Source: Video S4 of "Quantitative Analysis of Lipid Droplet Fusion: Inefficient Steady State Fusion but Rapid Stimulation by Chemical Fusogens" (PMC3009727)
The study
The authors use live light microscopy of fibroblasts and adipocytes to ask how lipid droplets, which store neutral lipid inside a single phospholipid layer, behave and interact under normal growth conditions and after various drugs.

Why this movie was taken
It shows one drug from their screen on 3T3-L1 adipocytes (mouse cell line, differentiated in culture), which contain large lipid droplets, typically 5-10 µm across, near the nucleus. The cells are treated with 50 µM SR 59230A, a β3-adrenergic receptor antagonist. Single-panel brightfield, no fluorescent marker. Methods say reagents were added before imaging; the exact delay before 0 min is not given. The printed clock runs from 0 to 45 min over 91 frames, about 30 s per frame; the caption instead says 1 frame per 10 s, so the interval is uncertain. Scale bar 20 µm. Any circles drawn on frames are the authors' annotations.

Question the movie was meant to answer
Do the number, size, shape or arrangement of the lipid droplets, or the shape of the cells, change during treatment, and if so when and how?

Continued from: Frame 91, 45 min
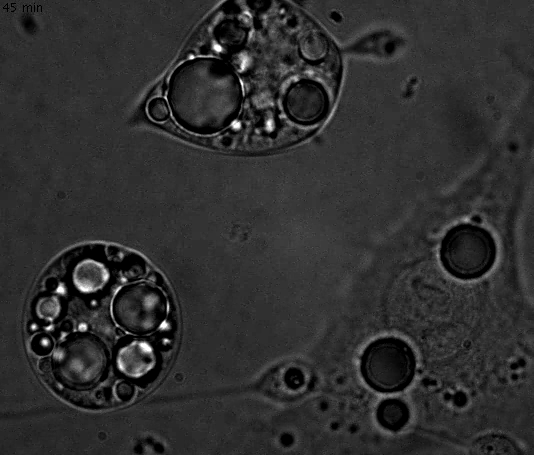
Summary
These adipocytes store neutral lipid in droplets whose phospholipid-and-protein surfaces normally keep the oil apart. For about the first 10 min of the clock, touching droplets mostly kept their identities while the upper cell remodelled its edges. From about 11 min, droplets began merging within single frame intervals. The upper cell's two largest droplets, about 12.9 and 9.6 µm, pooled at about 12 min into one of 14.4 µm. The flat cell began fusing by 16 min, collapsed its upper cluster at 20-21 min, and coarsened its lower cluster from 22 min until a late merger at 42 min. Product widths matched combined volumes, or in the flat cell somewhat exceeded them, so oil was pooled, with no sign of rapid lipolysis. Both compact cells later smoothed and retracted; the angular cell was egg-shaped by 29 min and nearly circular by 45 min.

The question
Yes: droplets became fewer, larger and rounder by fusion, clearest between about 11 and 29 min and sparser afterwards. The 6 and 16 min frames show the upper cell's big pair become one. The 16 and 29 min frames show the flat cell's upper cluster become one main droplet, and the 45 min frame shows its lower cluster reduced to one large droplet with a smaller partner standing clear of it. Cell shape also changed, by retraction and rounding of the compact cells. The movie answers what changed and how clearly. It answers timing only partly, because the delay after drug addition and the frame interval are uncertain, and it cannot by itself prove SR 59230A is the cause. The study's other movies help a little. Touching droplets in its fibroblast movie with no drug named stayed apart for 29 min, though those are different cells. H-89, a kinase inhibitor, produced similar fusion in adipocytes, so blocking the β3 receptor need not be the route.

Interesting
1. Touching droplets differed greatly in delay. The flat cell's upper cluster collapsed within about 1.5 min, while its lower cluster and the angular cell's pressed large droplets held longer. Surfaces may open by rare local failures that mergers help trigger. In protein-free model droplets, monolayer fusion is the rate-limiting step and its barrier depends on lipid composition (PMC12692553), which fits. The pattern is clear, the mechanism a guess. In the study's perilipin movie with this drug, the coat persists and gathers into patches around fusion. Fast imaging of such a coat and contact-to-fusion times across doses, with vehicle and unrelated amphiphilic amines, could test it.

2. The flat cell's pooled upper droplet stayed faceted until its satellites disappeared, then rounded. Small adhering droplets may mechanically deform large ones. I am moderately confident; three-dimensional imaging and laser removal of satellites could test this.

3. The angular cell rounded after fusion began, while the flat cell fused extensively without rounding. Fusion therefore does not require rounding, which could be a separate drug or toxic effect. The order is fairly secure, the cause unknown. Actin and adhesion reporters, viability dye, washout and a myosin inhibitor would help separate them.

